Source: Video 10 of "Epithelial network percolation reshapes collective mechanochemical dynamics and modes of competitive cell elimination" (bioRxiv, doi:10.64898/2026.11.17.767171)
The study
The authors mix control MDCK cells (dog kidney epithelium; DMSO-treated then washed, called DWO) with MDCK cells carrying DNA damage (mitomycin C-treated then washed, called MWO). They film how the two populations interact and follow ERK signalling and actin.

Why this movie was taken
It is a drug test on DWO cells bordering MWO cells. DWO cells express Lifeact-mCherry, which labels F-actin (orange in the caption, white/grey in this file). MWO cells have no actin label, so their bodies look black. Nuclei are blue, including in Lifeact-labelled cells. The authors call the long F-actin-rich protrusions at DWO-MWO borders EpiArms. PD0325901 (1 µM), a MEK inhibitor that blocks ERK activation, is added at time 0; a label names the drug. Single panel; the printed clock runs from -136 to 256 min over 99 frames, so about 4 min apart. Scale bar 20 µm.

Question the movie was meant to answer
Do the shape and behaviour of DWO cells and their protrusions differ before and after the MEK inhibitor is added, and if so, how and when?

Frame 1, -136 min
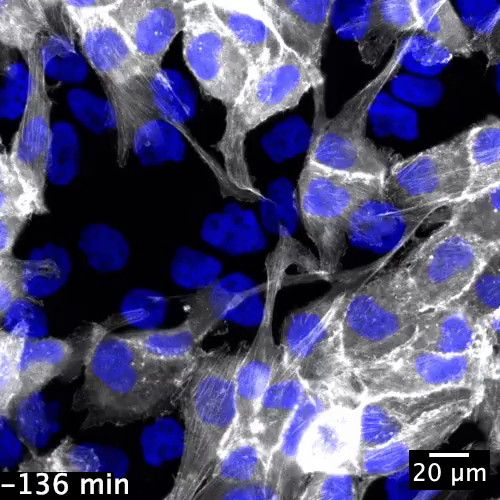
This is a mosaic epithelium in which healthy DWO cells share a sheet with DNA-damaged MWO neighbours. The dark areas between Lifeact-labelled cells are mostly not empty: many hold MWO nuclei, several of them large, whose unlabelled cell bodies fill the space. MDCK cells normally hold together through cadherin junctions backed by actomyosin, while Arp2/3-driven actin assembly pushes protrusions forward and stress fibres pull on substrate adhesions. In other epithelia, ERK promotes protrusion, adhesion turnover and migration, and travels as waves between neighbours. PD0325901 blocks MEK, ERK's activator, so the coming test asks whether border cells need this signal to make or keep their EpiArms.

More than two hours before the drug, the DWO cells are already strongly polarised into MWO territory. Several send out tapering arms tens of micrometres long, with F-actin bundles along their length, probably bearing tension. Some arms cross MWO nuclei, so they probably run under or over the damaged cells, though this view cannot show which. Away from the border, DWO cells remain epithelial: dense F-actin marks their shared contacts, as between the paired cells in the close-up, whose outer sides taper into arms. One frame cannot show whether arms are growing or retracting.

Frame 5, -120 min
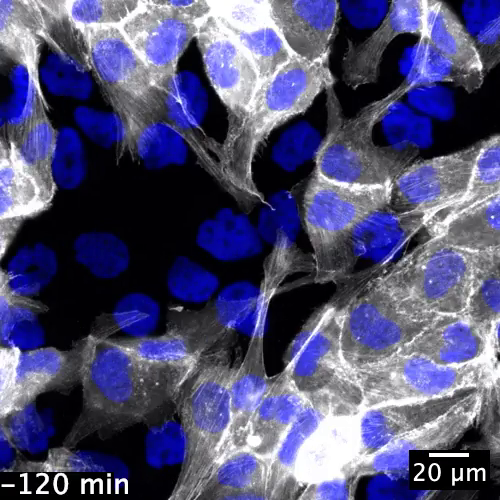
Before any drug, the DWO border cells are rebuilding their protrusions within minutes, so the baseline is dynamic. In the paired cells, the lower cell's tapering end spreads into a broad sheet, mostly by -128 min. Its partner pushes out a thin, fringed sheet between its neighbour and the MWO cells, reaching the edge of an MWO nucleus. This speed and shape suggest Arp2/3-driven lamellipodia, which could turn an arm into a wider foothold.

The pair's shared junction stays dense with F-actin and its two upper arms persist with lengthwise bundles, so the cells remodel their free edges without giving up cohesion or their anchored arms. Below the pair, a faint sheet from the lower-left DWO cells spreads over an MWO nucleus by -120 min and merges with the long strand that already crosses it, so that strand is partly masked rather than lost. The lower-left cell's broad edge meanwhile narrows to a point. Sheets therefore spread and shrink side by side, and arm loss after PD0325901 must exceed this normal turnover to implicate ERK.

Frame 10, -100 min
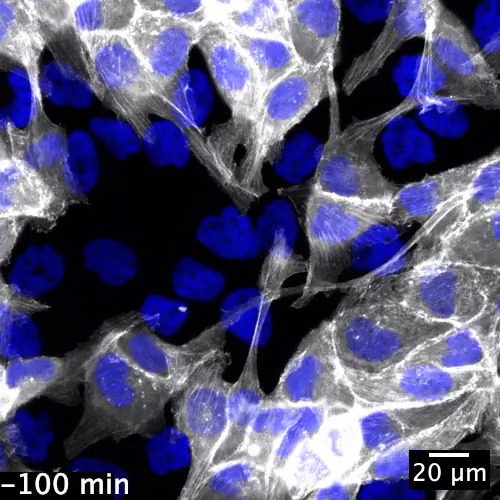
The DWO border cells now withdraw their new sheets while keeping the arms, so the broad footholds proposed earlier were mostly brief, exploratory lamellipodia. In the pair, the upper cell's fringed sheet shrinks from -116 min, leaves only fine strands by about -108 min, probably retraction fibres, and ends as a smooth concave edge. The lower cell's sheet narrows back toward a point. Both upper arms and the F-actin-dense junction persist, and the left arm slims, consistent with bundled, contractile actin outlasting the branched network of a sheet.

Protrusion shifts elsewhere. Where the pair's right arm meets a neighbouring DWO cell, an F-actin-rich fan spreads over an MWO nucleus from -116 min. At the far left, a smooth border loosens into a ruffled front. Below the pair, the lower-left sheet draws back by about -104 min and leaves the long strand across MWO territory exposed again.

DWO cells also proliferate: a rounded, actin-dense cell inside the lower group, with irregular condensed chromatin at -136 min, resolves into two nuclei by about -112 min. Sheets turn over within about 20 minutes, whereas many arms last longer.

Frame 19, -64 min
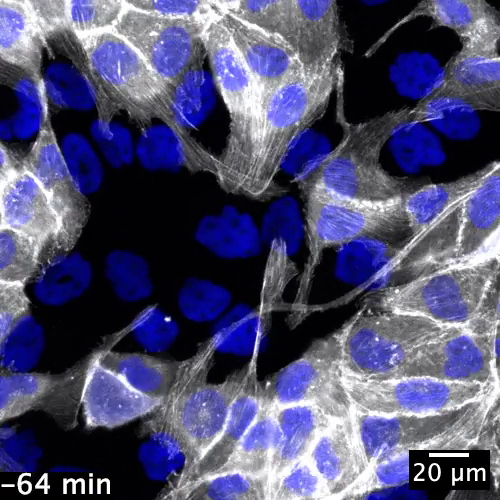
Still before the drug, the DWO cells show two routes to shape change. In the lower-left pair, a broad lamella has its sides withdrawn between about -88 and -72 min, leaving a slender, F-actin-bundled arm across an MWO nucleus; the central arm's broad, spade-like tip narrows in the same way by -64 min. An EpiArm can therefore form when a sheet narrows around an anchored tip. Conversely, the converging arms of the upper group join into one broad, fibre-rich front with a curved actin edge, closing the gap between them by about -80 min.

Between -72 and -64 min, the larger cell of the lower pair abruptly contracts, gains a dense F-actin cortex and loses its distinct nuclear boundary as nuclear signal fills the cell. This is probably mitotic entry with nuclear envelope breakdown, although acute injury remains possible. Its long lower taper thins and is gone by -64 min, while the arm at its apex persists, so contraction of the owner can remove a protrusion without any drug. Focal adhesions are known to disassemble at mitotic entry (PMC9106588). A cell at the right margin contracts similarly from about -80 min.

In the original pair, the junctional actin becomes beaded and the left arm thins, so its persistence does not mean stability.

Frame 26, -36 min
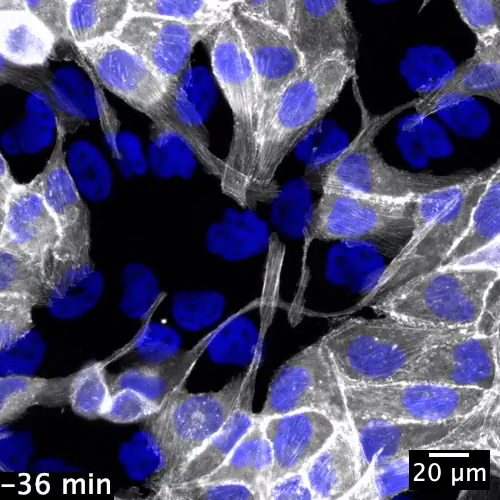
Mitosis is now confirmed in the lower-left DWO pair: the contracted cell cleaves between -48 and -44 min into two daughters with distinct nuclei, which rules out acute injury. A dense F-actin patch remains between them, probably the contracted cytokinetic ring plus a new junction. The arm at the pair's apex survives, though it may belong to the undivided neighbour. At the upper left, another cell rounds up and gains strong cortical F-actin, probably also entering mitosis.

Border cells mostly convert sheets into arms, still before the drug. The upper group's broad front narrows to a small square-ended tip after -48 min, a fringed lamella at the upper left becomes a slender arm on an MWO nucleus, and the sheet feeding the long strand thins as a gap opens beside it. This repeats the narrowing route, probably contraction around anchored tips. The upper-right arm withdraws, while the original pair's beaded junction becomes continuous again.

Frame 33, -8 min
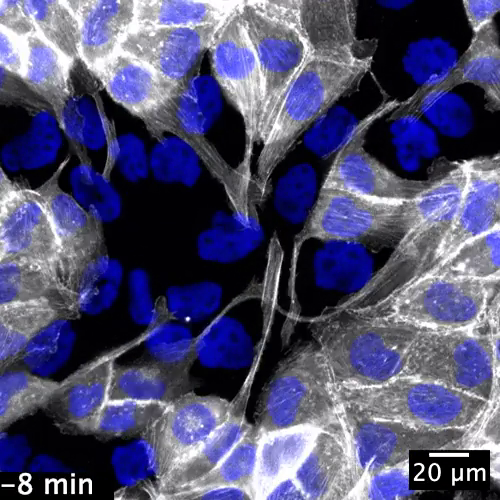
The DWO cells go on dividing and remodelling their border just before the drug, so proliferation and protrusion run together at baseline. The lower-left daughters flatten, and their dense midzone patch resolves into straight F-actin-rich junctions by -8 min, rebuilding epithelial contacts. Their group's arm persists as a longer, continuous bundle, while its tip on an MWO nucleus broadens. The rounded upper-left cell has given way to an actin-rich area with two nuclei, consistent with division, though its cleavage is unclear. At the bottom, another cell abruptly gains a dense cortex by -12 min, probably entering mitosis.

The upper group's square tip narrows and splits into tapering arms, one reaching an MWO nucleus, again suggesting contraction around anchored tips. At the upper left, one arm curves and a faint, thin process extends across an MWO nucleus, while the left group's opposing arm shortens and thins. MWO nuclei also shift nearby, so the damaged neighbours are not a fixed substrate; whether the arms push them is unclear.

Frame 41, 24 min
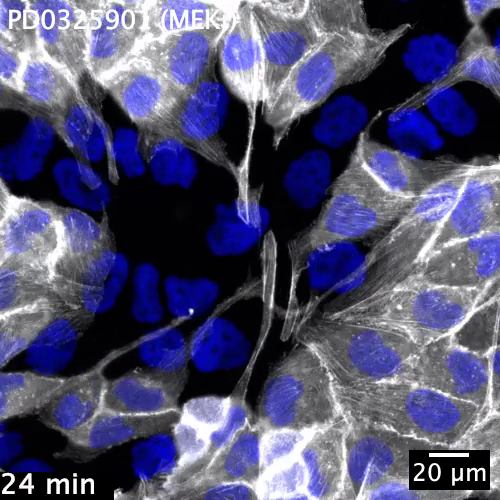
In the first 24 minutes of MEK inhibition, DWO border cells lose several protrusions, keep others and make at least one, so an effect beyond baseline turnover is not yet clear. MEK inhibitors usually lower active ERK within minutes, but the movie has no ERK readout, and shape changes could lag.

The strand bridging the upper group and original pair is already broken by 4 min, and its remnant withdraws. The upper-group cell that gave it up does not simply retreat: its corner advances by about 20 µm as a new fibre-rich taper toward an MWO nucleus. The upper group's right arm shortens to a stub by 24 min, while its left arm remains attached over an MWO nucleus as a slender, F-actin-rich bundle, probably under tension. The lower-left arm loses its broad tip but stays long, again resembling a sheet collapsing around an anchored core. The original pair's lower cell still spreads a small fringe, so protrusion has not stopped.

The bottom mitotic cell cleaves by 20 min; its left neighbour, rounding from about -4 min, divides by 24 min. Cells committed to mitosis around drug addition can therefore finish division.

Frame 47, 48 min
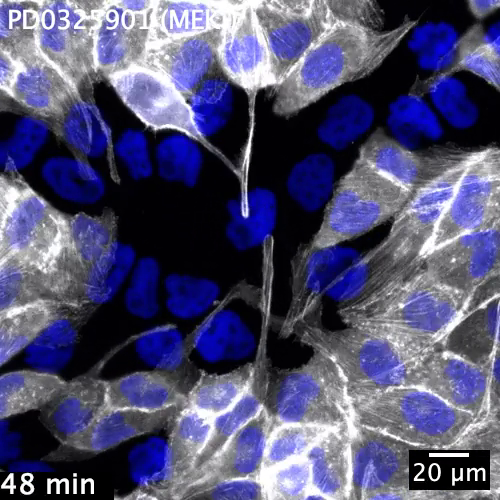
DWO border cells now retract on balance: several links shorten or part, as expected if ERK supports protrusion and adhesion renewal, though baseline also had losses. The original pair loses its link to the upper-right cell by about 32 min, leaving a blunt end, and the upper group's right stub is absorbed into a smooth edge. To the right of the central arm, DWO lamellae pull back from about 32 min and openings grow between neighbours. The lower-left arm's tip withdraws and the arm bows, suggesting lost anchorage or tension.

Not every front retreats. The upper group's new taper toward an MWO nucleus keeps its reach and bundles its actin, so MEK inhibition has not prevented an arm-like shape from forming. Two F-actin bundles, the upper group's and the central arm, persist but slim and straighten, so established bundles outlast sheets. The newest daughters spread, rebuild junctions and show a small fringe, so actin assembly is not abolished.

Another upper cell abruptly contracts by 44–48 min, its cortex dense and nuclear boundary lost, probably mitotic entry. A G2 cell may no longer need ERK; it still keeps its arm.

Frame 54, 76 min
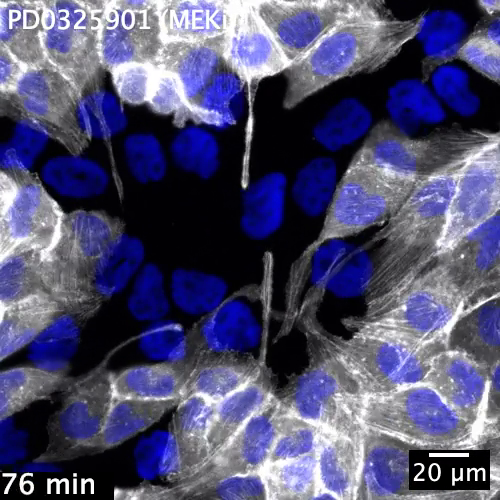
DWO border cells continue to lose reach under MEK inhibition, and retraction now affects the long arms that had outlasted their sheets. The upper group's EpiArm holds until about 56 min, then its tip pulls back and clears the MWO nucleus; the facing central arm also shortens, by about 6 µm, widening the gap between their tips from about 17 to 35 µm. Both keep dense lengthwise F-actin, so their tips probably lose anchorage while contractile bundles reel in, rather than the actin dissolving. The MWO nucleus moves at the same time and may contribute to the separation.

The loss is uneven: one upper-left process withdraws, but its neighbour thins and reaches farther, and the lower-left arm persists.

The upper contracted cell is confirmed in mitosis and its arm shortens sharply by 52 min, as expected when adhesions disassemble at mitotic entry (PMC9106588). Two nuclei appear by 68 min with dense actin between them by 72 min, then a ruffled sheet spreads over an MWO nucleus. Local actin protrusion therefore continues despite the drug, probably aided by post-mitotic respreading.

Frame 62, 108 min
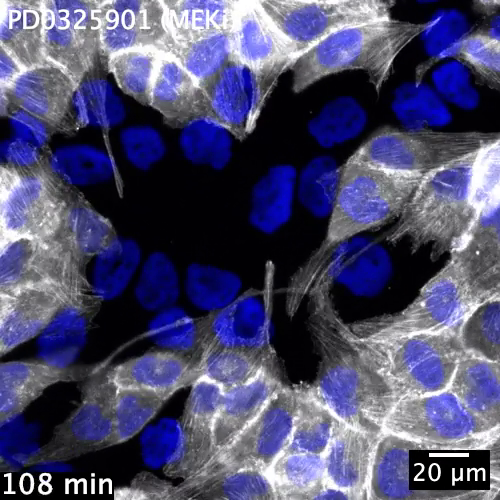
DWO border cells keep losing reach under MEK inhibition, but by retracting individual arms rather than losing F-actin everywhere. The upper group's EpiArm shortens mostly between 80 and 96 min, ending as a dense stub merged into the cell edge. Its tip draws back roughly 28 µm while the nearest MWO nucleus shifts only a few micrometres sideways, so retraction, not displacement of that nucleus, explains most of the widening. Failed anchorage with continued contractility remains likely.

The facing central arm barely shortens, and the upper-left and lower-left arms persist, so established bundles can survive nearly two hours of drug. At the upper right, a tapered DWO end spreads into a two-pointed sheet, so protrusion continues.

On the right, a broad lamella parts from its neighbours by 88 min, leaving frayed, fibre-like edges around an MWO nucleus. An adjacent DWO cell contracts and gains a dense cortex then, probably entering mitosis, so this opening cannot be credited to MEK inhibition alone. The upper daughters flatten, establish a straight junction and replace their ruffles with a smoother edge.

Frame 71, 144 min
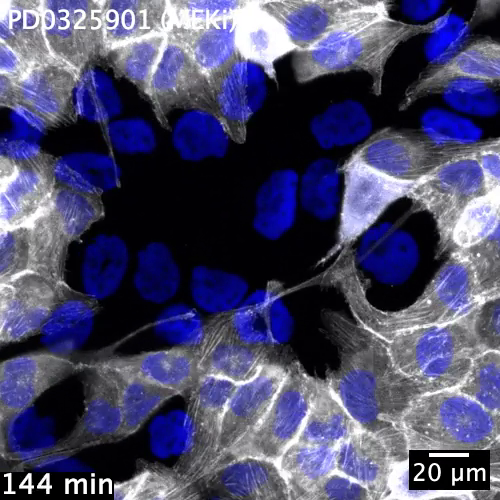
Mitotic contraction now adds to the loss of EpiArms, so not all of it can be credited to MEK inhibition. In the close-up, a DWO border cell keeps its nucleus until 132 min. By 136 min nuclear signal begins filling the cell, and by 144 min the cell has contracted and lost its nuclear boundary, probably nuclear envelope breakdown. Its broad, fibre-rich arm collapses to a thin, beaded strand, probably a retraction fibre. An upper-group cell contracts by 128 min and later withdraws its slender arm, showing that the earlier stub was partly its own; a neighbour's pointed end remains.

The central arm of an uncontracted group shortens by about 11 µm, mostly by 128 min, so retraction also occurs without visible mitosis. The thin bridge beside it straightens, suggesting rising tension. On the right, frayed lamellae draw back and leave smooth, curved actin edges around an MWO nucleus.

Protrusion still persists: an upper-right DWO cell extends a new tapering end between MWO nuclei, while the upper-left and lower-left arms survive.

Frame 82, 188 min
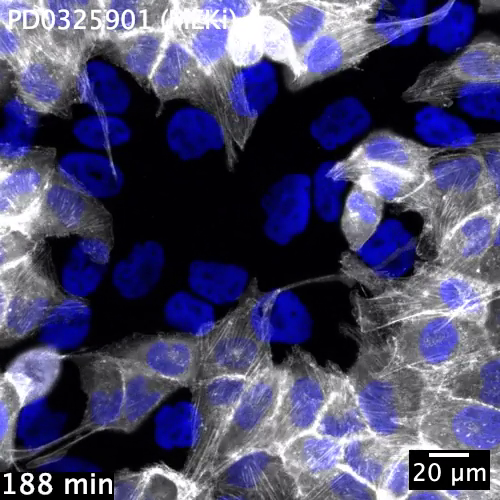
The DWO cells are now losing arms largely because their owners divide, while neighbours still protrude despite MEK inhibition. The lower-left EpiArm, until now among the most durable, stays straight and taut to 160 min. At 164 min the cell it joins contracts with nuclear signal filling it, probably mitotic entry, and the arm thins to a strand that vanishes by 180 min. Mitotic adhesion loss explains this better than a direct drug effect.

The close-up cell confirms mitosis, cleaving by 164 min with nuclei distinct by 180 min; its retraction fibre is gone by 160 min. The dense upper-group cell also divides, showing two lobes by 164 min.

Protrusion elsewhere argues against a block: the upper group's pointed end lengthens by about 12 µm and a left-group sheet spreads onto an MWO nucleus. An upper-group cell with two points withdraws one but keeps the other as a narrow arm across MWO nuclei. DWO edges also close in around the enclosed MWO nucleus, although the lamella below it splits open. The central arm is short but not gone, and the upper-left arm persists.

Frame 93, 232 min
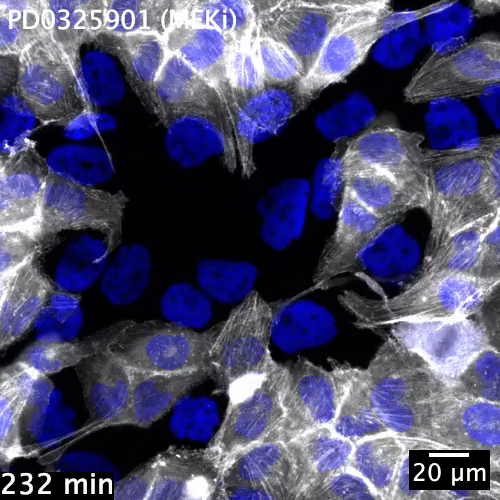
Post-mitotic DWO cells now win back ground that division had cost them, so four hours of MEK inhibition does not stop spreading. In the close-up, the daughters flatten and keep dense F-actin at their contacts; the small one spreads alongside the enclosed MWO nucleus, and its neighbour's point broadens by 204 min into a ruffled sheet over another. The lower-left cell divides by about 196 min. The upper group's dividing cells respread, its pointed end becomes two bundled prongs, and the left group's sheet curls into a hooked arm.

Cell loss begins on both sides. A central-group DWO cell collapses between 208 and 224 min into an angular, actin-dense body. Its nucleus shrinks inside it instead of dispersing, which suggests apoptosis or extrusion rather than mitosis. It is a daughter of the cell that divided at 24 min. The central arm's remnant beside it thins away. Another actin-dense body appears at the lower margin by about 200 min. Beneath the thin upper-left arm, an MWO nucleus becomes lobed and compact from 224 min, probably dying. The arm persists over it, but whether it presses on that cell is unknown.

On the right, one DWO cell loses its nuclear boundary by 220 min, probably mitotic entry.

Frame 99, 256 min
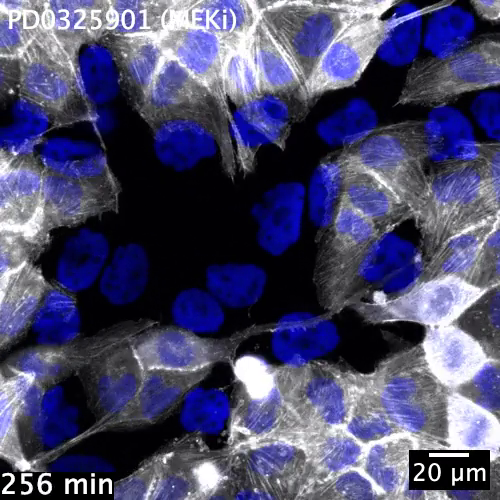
DWO cells end the movie still able to build protrusions under MEK inhibition, while cells of both genotypes are being lost. The sister of the DWO cell that collapsed earlier narrows from 236 min, its actin-bundled apex drawing in, and by 244 min shrinks into a dense F-actin body against it. Its nucleus is mottled, then compressed and displaced, rather than dispersed as in the mitotic cells. This suggests apoptosis or extrusion, with fine strands left where its apex was anchored. In a human mammary epithelium, ERK/Akt waves from dying cells protect neighbours (PMC11308913), so drug-lowered survival signalling could contribute. But both cells descend from one division just after drug addition, so a shared mitotic defect is an alternative.

Under the upper-left arm, the compact MWO nucleus shrinks further and by 252 min has faded to a faint blur, consistent with death and extrusion, and a DWO sheet advances to the arm's tip.

The thin bridge outlasts these losses and now spans an MWO nucleus. On the right, two more cells contract beside the one already rounded, probably entering mitosis. Meanwhile a right-group sheet broadens, the upper group fans over an MWO nucleus, and the left hook retracts into a broad edge.

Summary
DWO border cells advance on MWO neighbours by turning over two actin structures: short-lived, ruffled lamellipodia, and longer-lived arms with lengthwise F-actin bundles. Before the drug, sheets come and go within about 20 minutes (-136 to -100 min). Some narrow into arms (-88 to -8 min), probably by contracting around anchored tips. DWO cells keep F-actin-dense junctions and divide throughout; already at -64 min one dividing cell loses a long taper.

After PD0325901, the strand between the upper group and the original pair breaks by 4 min and the pair's upper-right link by about 32 min, yet a new taper advances about 20 µm by 24 min. The facing upper and central arms part from 56 min; the upper arm retracts mostly between 80 and 96 min, while the central arm shortens by about 10 µm by 140 min and its remnant lasts to about 232 min. From about 128 min, mitotic contraction removes further arms, including the lower-left one by 180 min. Daughters respread by 232 min, with sheets, fans and short prongs over MWO nuclei. Two sister DWO cells collapse between 208 and 244 min, and an MWO nucleus under the upper-left arm compacts and fades (224–256 min). Other MWO cells still hold the central territory.

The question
The movie answers this partly. Border turnover slows after MEK inhibition: DWO cells newly cover about 160 µm² per minute in the analysed area before the drug and about 84 between 4 and 188 min, while loss falls less, from about 135 to 94. Loss therefore outruns gain, and DWO coverage falls from about 66% at 8 min to 56% at 176 min, then partly recovers to about 61% by 248 min. Long arms become fewer over about 30–180 min and parts of the border become smoother, suggesting weaker protrusion and arm maintenance. F-actin bundles, junctions, ruffling and division continue, and sheets and prongs remain at 256 min, so protrusion is not blocked. Attribution to ERK is uncertain: arms also withdrew before the drug, mitosis removed others, and this single field has no vehicle control or ERK readout.

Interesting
1. Arms can arise when sheets narrow around anchored tips (-88 to -64 min; again by 232 min). This could make arms adhesion-dependent remnants of lamellipodia. I am fairly confident of the shape change, less of the mechanism. Test with paxillin imaging, Arp2/3 or ROCK inhibition, and laser cutting of arms.

2. Mitosis often costs a DWO cell its protrusion, before the drug (-68 to -64 min) and after it (48–180 min), and daughters later respread. Division could therefore periodically reset the border. Adhesion disassembly at mitotic entry is established (PMC9106588). I am confident of the sequence in several cells, but not of its effect on competition. Test by tracking arm lifetime against cell-cycle reporters, with and without G2 arrest.

3. The two DWO cells that collapse late (208–244 min) are sisters from one division completed at 24 min in the drug. A defect inherited from that mitosis, falling ERK survival signalling or imaging damage could each explain it. I am fairly confident of the lineage, not of the cause. Test with caspase and ERK reporters, lineage tracking, z-stacks and vehicle controls.

